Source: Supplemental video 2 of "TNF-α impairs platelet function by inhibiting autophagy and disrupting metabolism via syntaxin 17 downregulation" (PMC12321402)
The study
The authors ask how the inflammatory cytokine TNF-α affects the metabolism and clotting function of platelets. They use human and mouse samples, including platelets from patients with JAK2 V617F-positive polycythemia vera, a myeloproliferative neoplasm (MPN), and from age- and sex-matched healthy controls. Most of the patients were on standard therapy.

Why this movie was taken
It is an example run of the platelet strength assay on the ATLAS system with an MPN sample; Supplemental Video 1 is the healthy-control run. Sensors measure the force that platelets exert as they contract within a clot, and the assay evaluates the first 10 minutes of clot contraction. The frames show one field in blue-green false colour with numbered circles (labels up to 27), some with outlines, crosshairs and small signed numbers. The paper text does not explain the colour scale, circle colours, numbers or their units; the circles probably mark individual sensor positions. No clock or scale bar is visible, and the frame interval is not stated.

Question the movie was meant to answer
How does the force exerted by MPN platelets on the sensors behave during the initial minutes of clot formation?

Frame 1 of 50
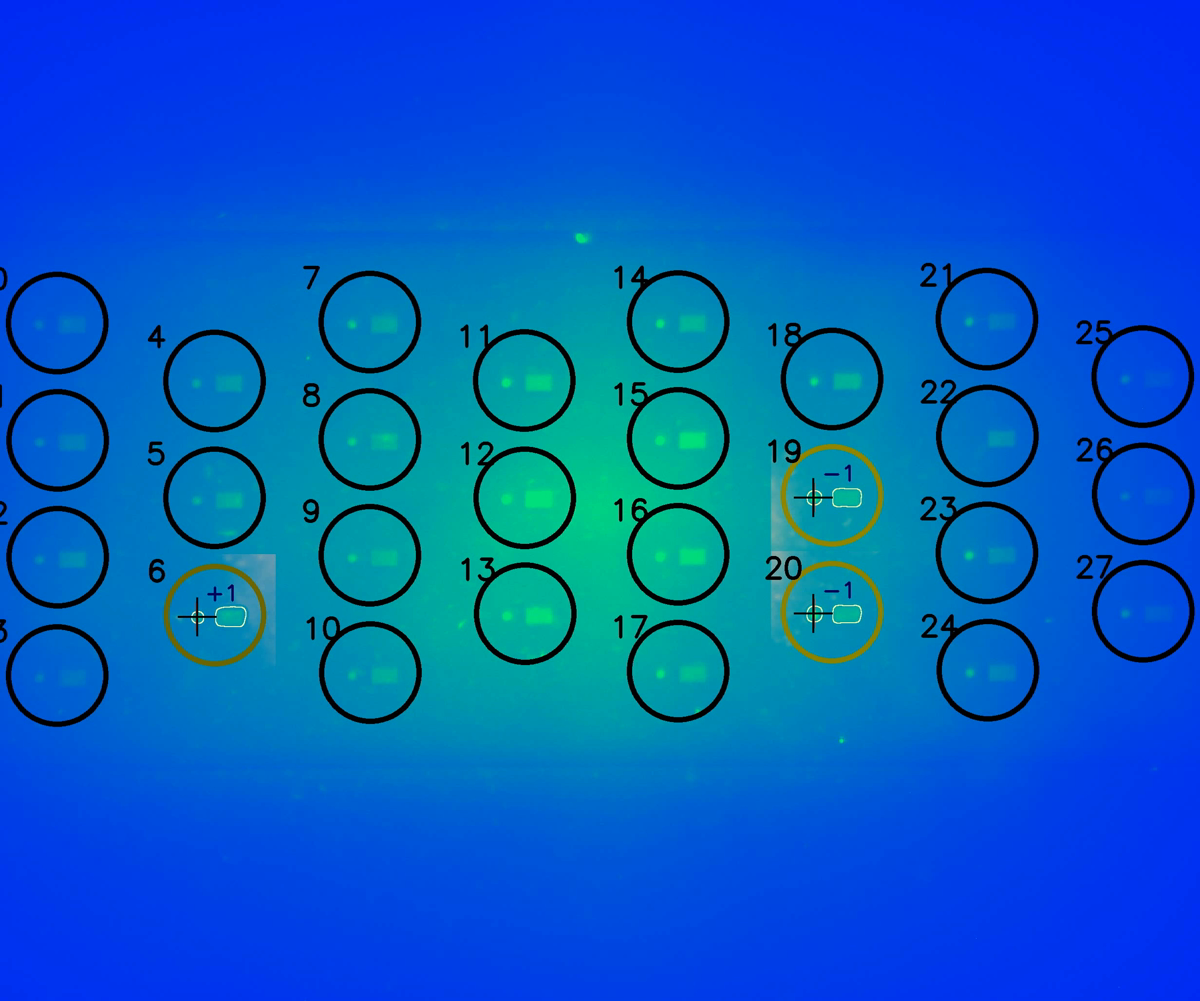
Platelets from a patient with JAK2 V617F-positive MPN are about to be tested for how hard they pull as they build a clot. Nearly every numbered site holds a small round post beside a larger rectangular block; site 22 shows a block but no visible post, so it probably cannot report force. In published sensors of this design, blood is driven over a rigid block and a flexible post coated with collagen and von Willebrand factor, and the steep shear gradient there promotes platelet capture through GPIb and activation (PMC6416331). αIIbβ3 integrin then links the platelets to one another through fibrinogen and von Willebrand factor. Calcium- and Rho-kinase-driven myosin II pulls on their actin, and the force passes through the integrins to bend the post toward the block. The readout therefore depends on adhesion, aggregate growth and ATP-consuming contraction together, and a weak signal could come from a fault in any of them.

At this point the platelets show no clear contraction: posts and blocks remain separate, with no obvious aggregate bridging them. Only sensors 6, 19 and 20 carry outlines, crosshairs and values, +1, −1 and −1; if these report post displacement, their small size and mixed sign fit a resting baseline. The brighter centre of the field is probably uneven illumination rather than platelet accumulation. The test is how soon, how strongly and how uniformly the posts begin to bend.

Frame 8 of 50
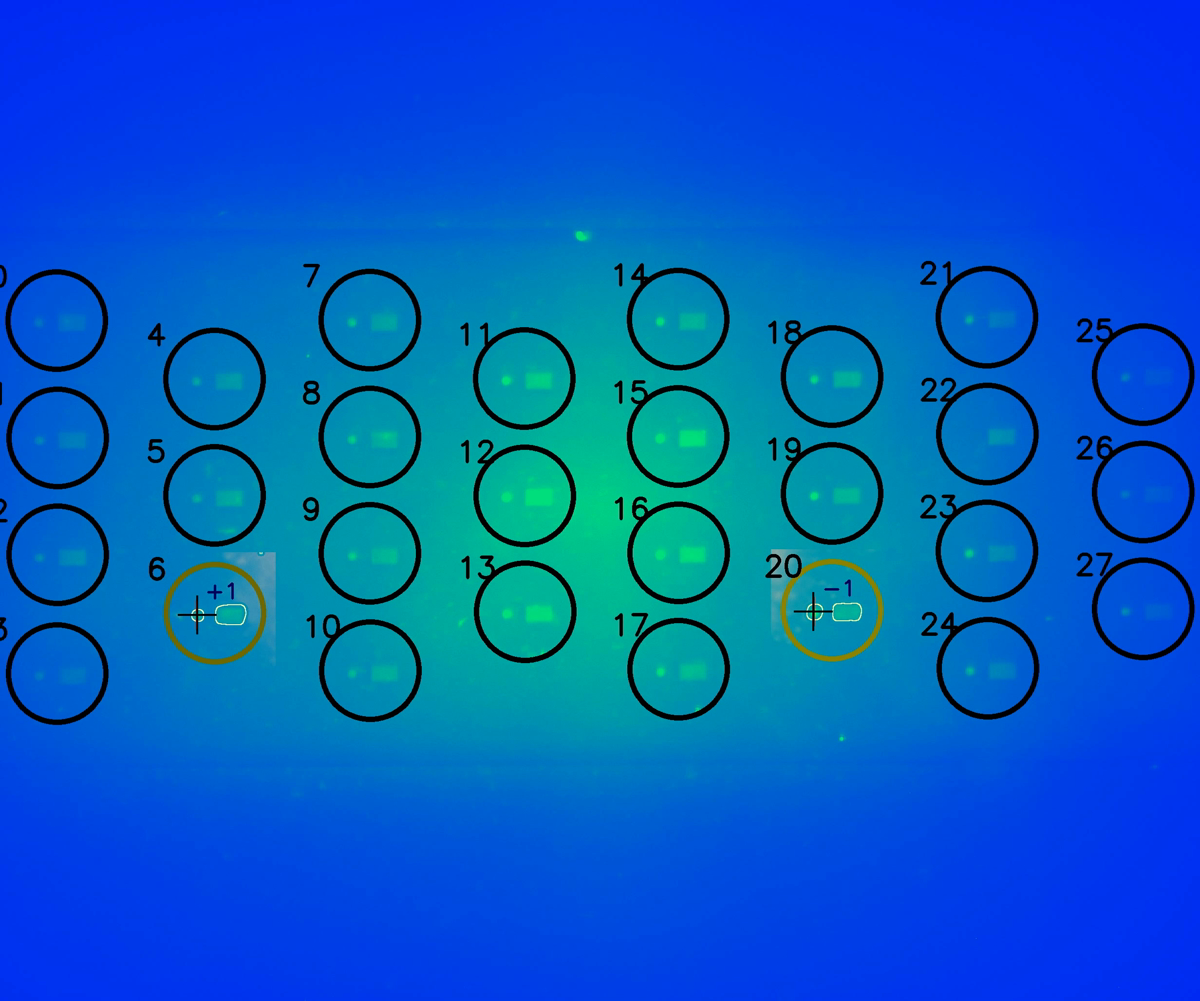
The MPN platelets still exert no measurable pull on the sensors. Sensors 6 and 20 still read +1 and −1, and each post stays separate from its block with no aggregate visibly bridging them. Sensor 19 drops in and out of the readout and goes from −1 to 0 when it returns, while its post stays put. This is most simply intermittent tracking, since platelets that had begun contracting would move the post progressively toward the block.

A lag is expected, because platelets must first adhere, activate and join into a continuous aggregate before myosin force can reach the post. The platelets may not have arrived yet, or a thin, unconnected layer may be forming below what this contrast reveals. With no known frame interval, this flat stretch cannot yet be called delayed or weak contraction.

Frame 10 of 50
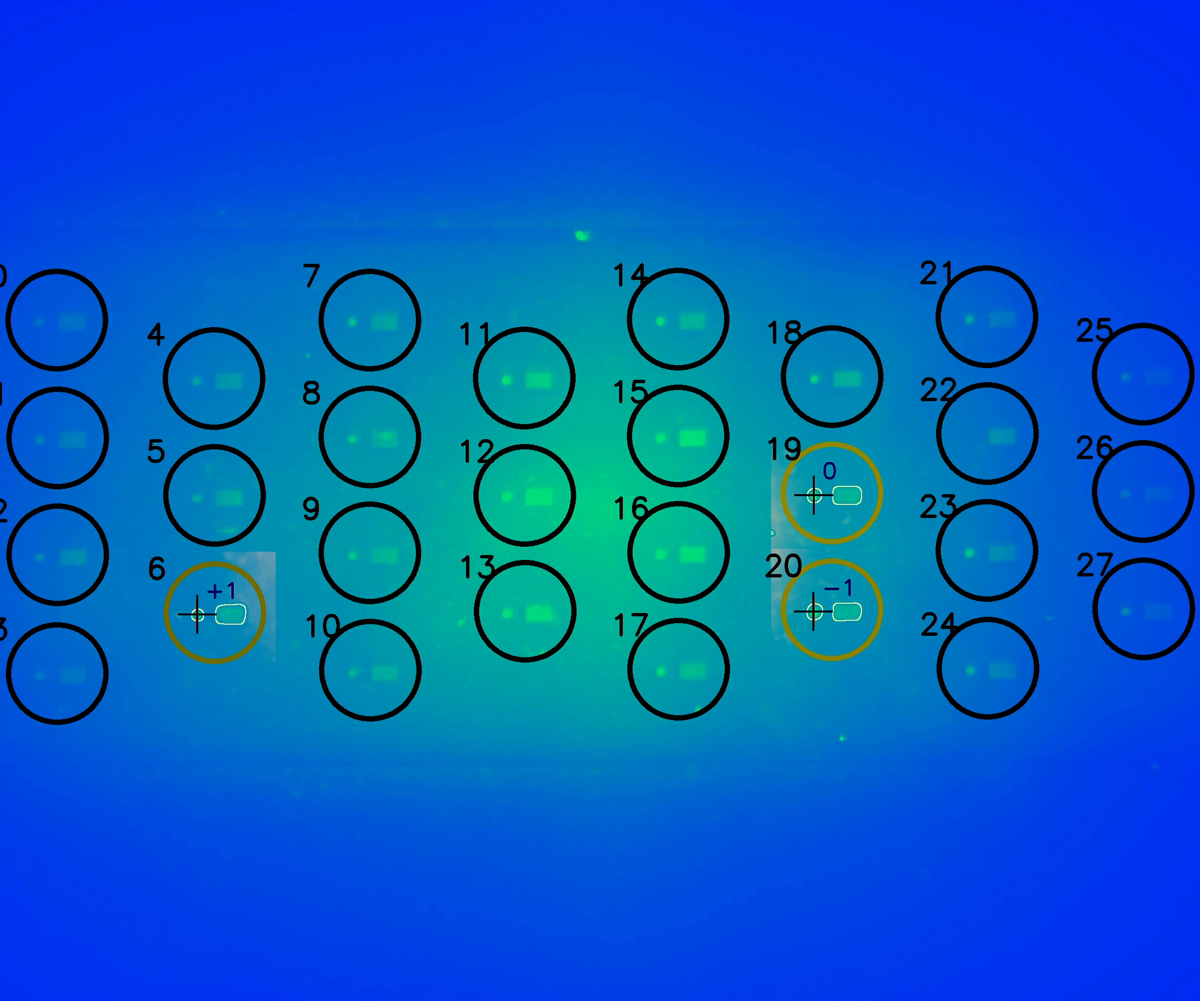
The MPN platelets still produce no sustained pull on the sensors. Sensor 6 rises from +1 to +2 and falls back, sensor 19 returns to the readout at −1 and then reads 0, and sensor 20 holds at −1. No post shifts toward its block and no aggregate visibly joins the two.

A contracting aggregate should keep pulling harder as platelets join it and more myosin engages, so the reading should climb in one direction. A one-unit rise that reverses by the next frame is more likely tracking noise, and it sets a rough floor: platelet force will be convincing here only when a reading moves beyond about one or two units and stays there. Forces below that floor, from a few adherent platelets not yet linked across the gap, would go undetected, so the platelets may be active without yet bending a post.

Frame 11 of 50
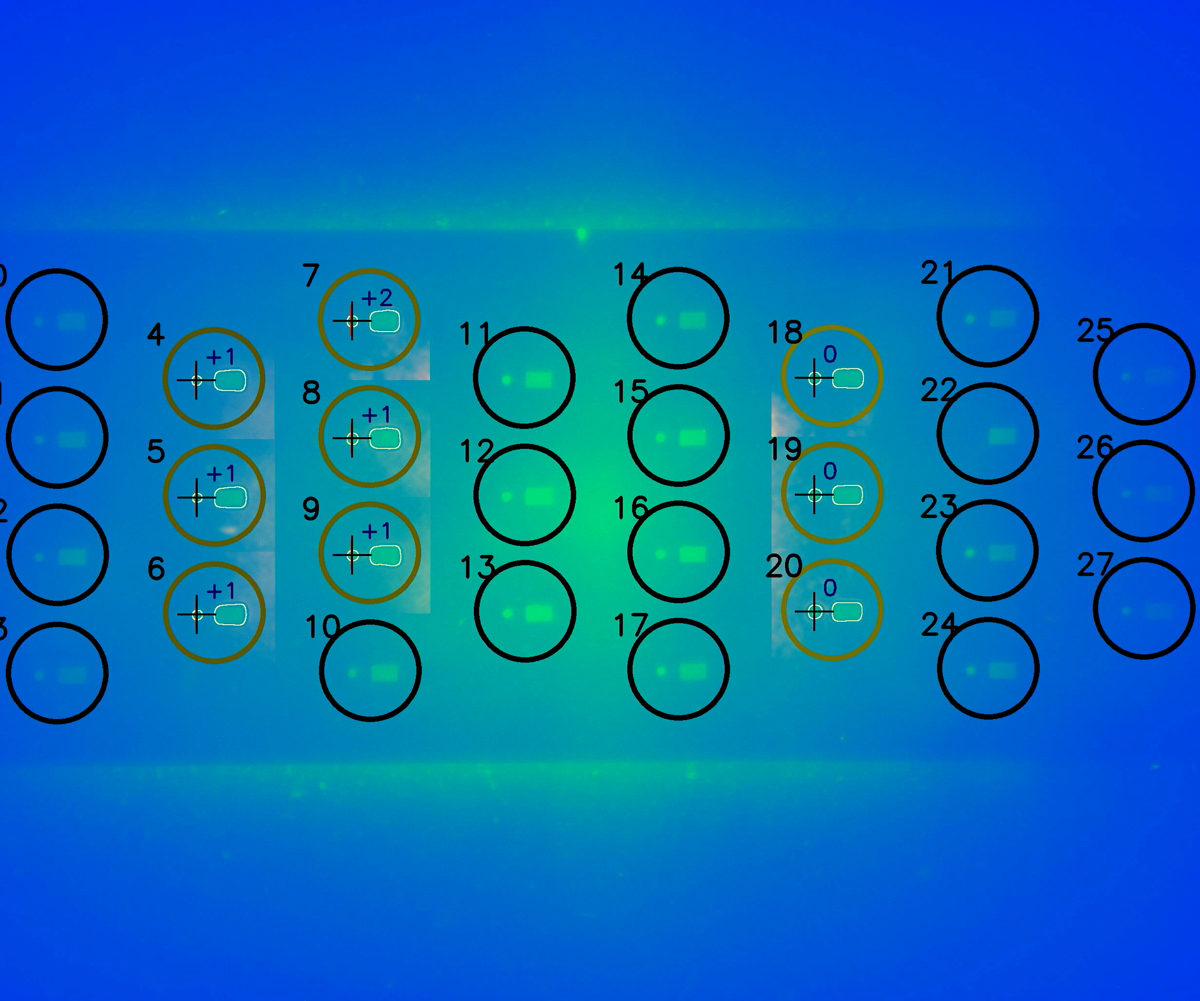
The sample has probably just reached the sensors, so platelet capture on the blocks and posts may be starting now, but the platelets are not yet pulling measurably. The strip containing the sensors changes all at once: its two long edges, probably the channel walls, become sharply marked because the material outside brightens by about 40% and the strip itself by less than 10%. Specks inside it fade, several blocks stand out better and many posts blur. Blood replacing a clear priming fluid would do this, because red cells absorb and scatter light within the channel. The healthy-control run makes the same change at the same frame, so this is probably a scheduled step of the assay; a change of illumination at that step could contribute.

The new contrast would also explain why six more sensors (4, 5, 7, 8, 9 and 18) join the readout together. Their values, 0 to +2, lie within the noise floor, and sensor 20 moves only from −1 to 0. No post bends and no aggregate bridges a gap. If blood did arrive here, the earlier flat readings preceded platelet contact and say nothing about MPN platelet strength; the lag to contraction should be counted from about this frame.

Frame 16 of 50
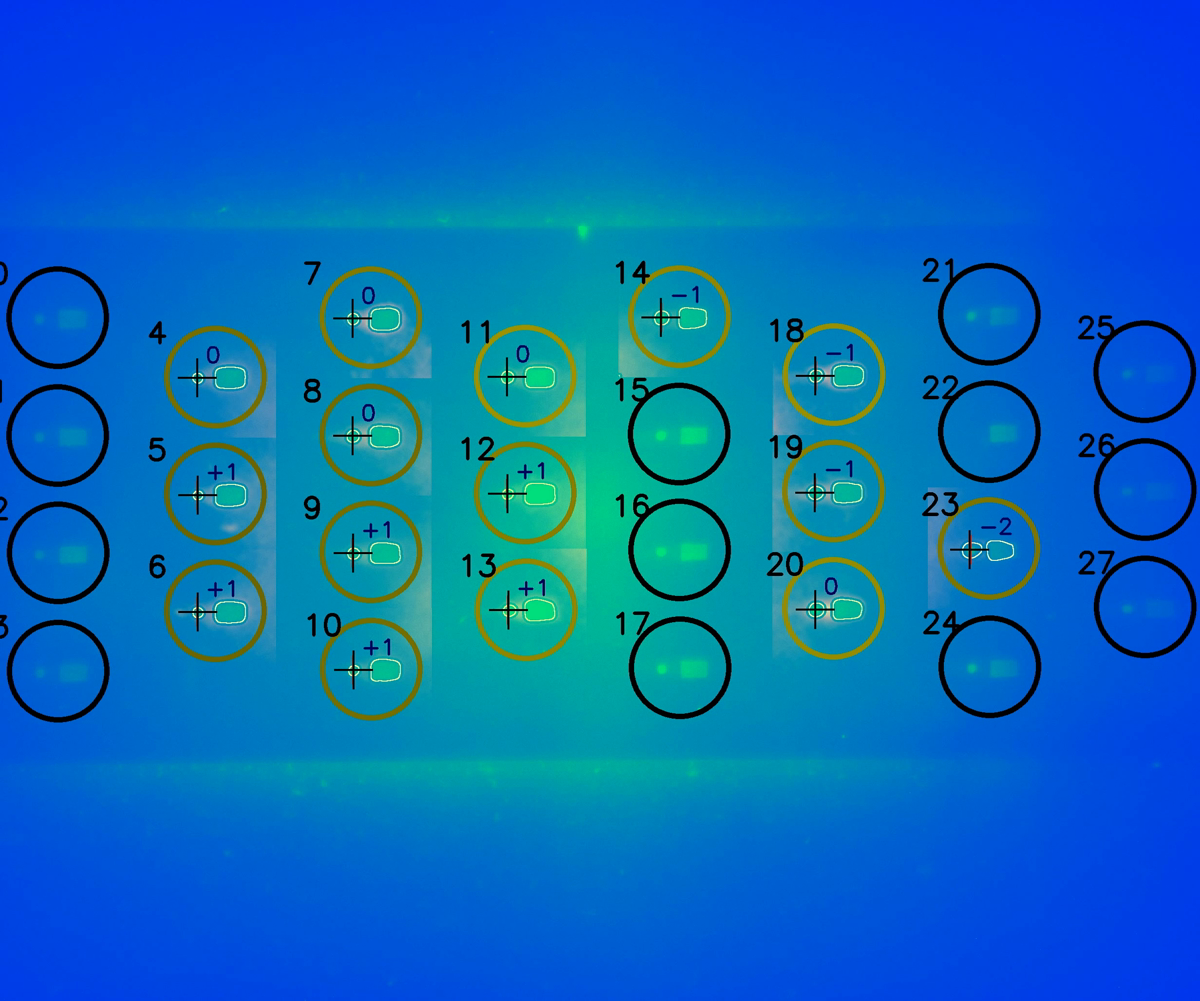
The MPN platelets have probably begun collecting on the sensors, but they still exert no resolvable force. Among sensors tracked at both ends of the interval, readings stay level or fall (sensor 7 from +2 to 0, sensor 18 from 0 to −1), whereas a strengthening clot should make them climb. No post moves visibly toward its block.

A halo appears around the blocks and posts where there was none at frame 11, most strongly at sensors 7, 8 and 20. These sites were already tracked and contrast-enhanced at frame 11, so that enhancement alone explains the new halo less well than early platelet accumulation, although the signal is unlabelled. Sensors 10–14 and 23 also enter the readout, most of them one after another.

Sign follows position along the channel, with sensors toward one end reading mostly 0 to +1 and those toward the other mostly 0 to −1, reaching −2 at newly tracked sensor 23. That pattern predates the probable blood arrival at 6, 19 and 20, and the healthy-control run shows the same gradient early on, so it probably reflects a calibration offset rather than platelets pulling in opposite directions. Each sensor is best judged against its own baseline.

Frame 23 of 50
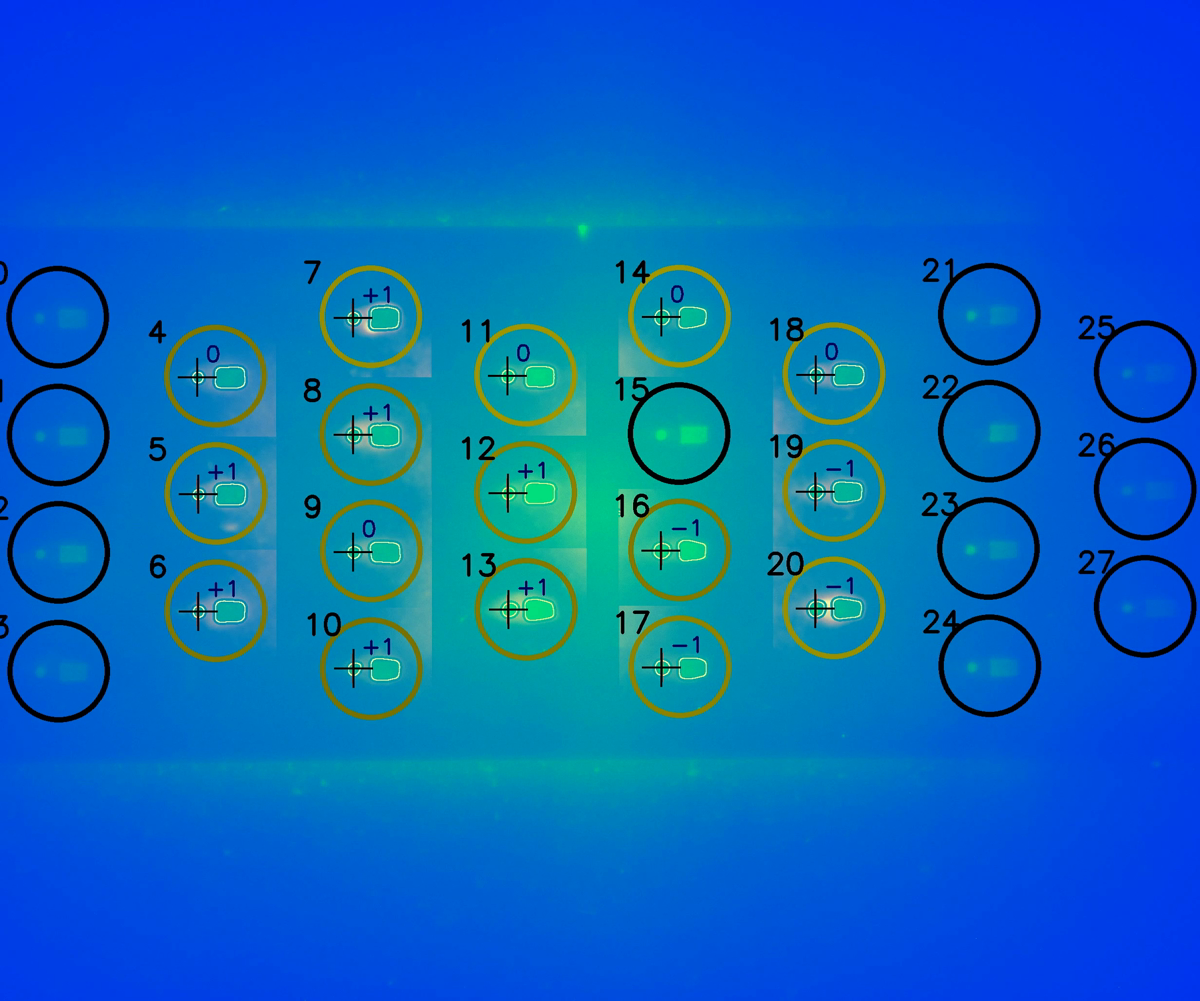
The MPN platelets are probably collecting at many sensors, unevenly, but they are not yet pulling measurably on them. The bright patch in the narrow space between post and block strengthens clearly at sensors 7, 8 and 20 and more modestly at 13, 18 and 19, while 9 lags behind. Because these sites are tracked in the same way, local contrast enhancement alone explains the uneven patches less well than aggregates growing where shear favours platelet capture.

Force does not follow this growth. Sensor 20 reads only 0 to −1 and sensor 7 stays at 0 or +1. Sensor 13 rises to +2 in frames 17–19 as its halo forms, then returns to +1, so any pull there is brief or within tracking noise. If the patches are platelets, adhesion has run ahead of detectable force: the aggregates may still be too loose or poorly anchored to transmit myosin tension, or too small to bend a post. The largest negative reading, −3 at sensor 23, is brief and precedes loss of tracking.

Sensors 15, 17, 21, 23 and 24 enter and leave the readout, so their appearance reflects marginal detection.

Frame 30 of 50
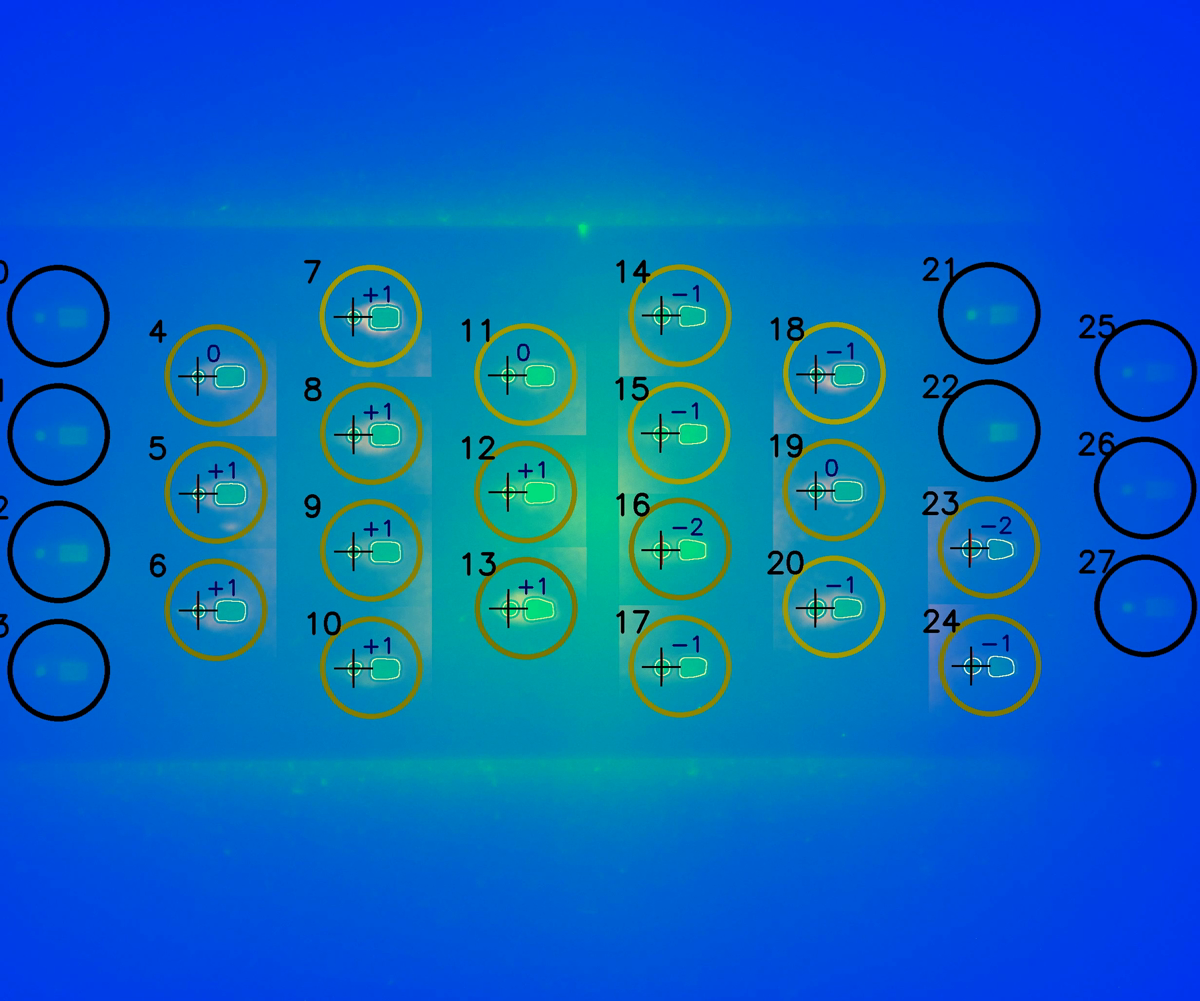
The MPN platelets still generate no resolvable force, even though their suspected aggregates persist. Readings flicker by about one unit around each sensor's baseline: sensor 13 touches +2 in frame 29 and returns to +1, sensor 20 alternates between −1 and 0, and sensor 16 reaches −2 only in the latest frame. No post moves visibly toward its block.

The patches at 7, 8 and 20 level off near the brightness they had already reached, while those at 13 and 18 end the interval brighter. If they are platelets, some sites are still recruiting neighbours but none tensions its αIIbβ3 links enough to bend a post. Impaired ATP supply to myosin is one possible cause. Another is weak thromboxane amplification if this patient takes aspirin, a common polycythemia vera treatment; blocking thromboxane generation lowers force on these sensors (PMC6416331). The movie cannot separate these.

Sensor 15 returns to steady tracking, so more sites now share the flat response.

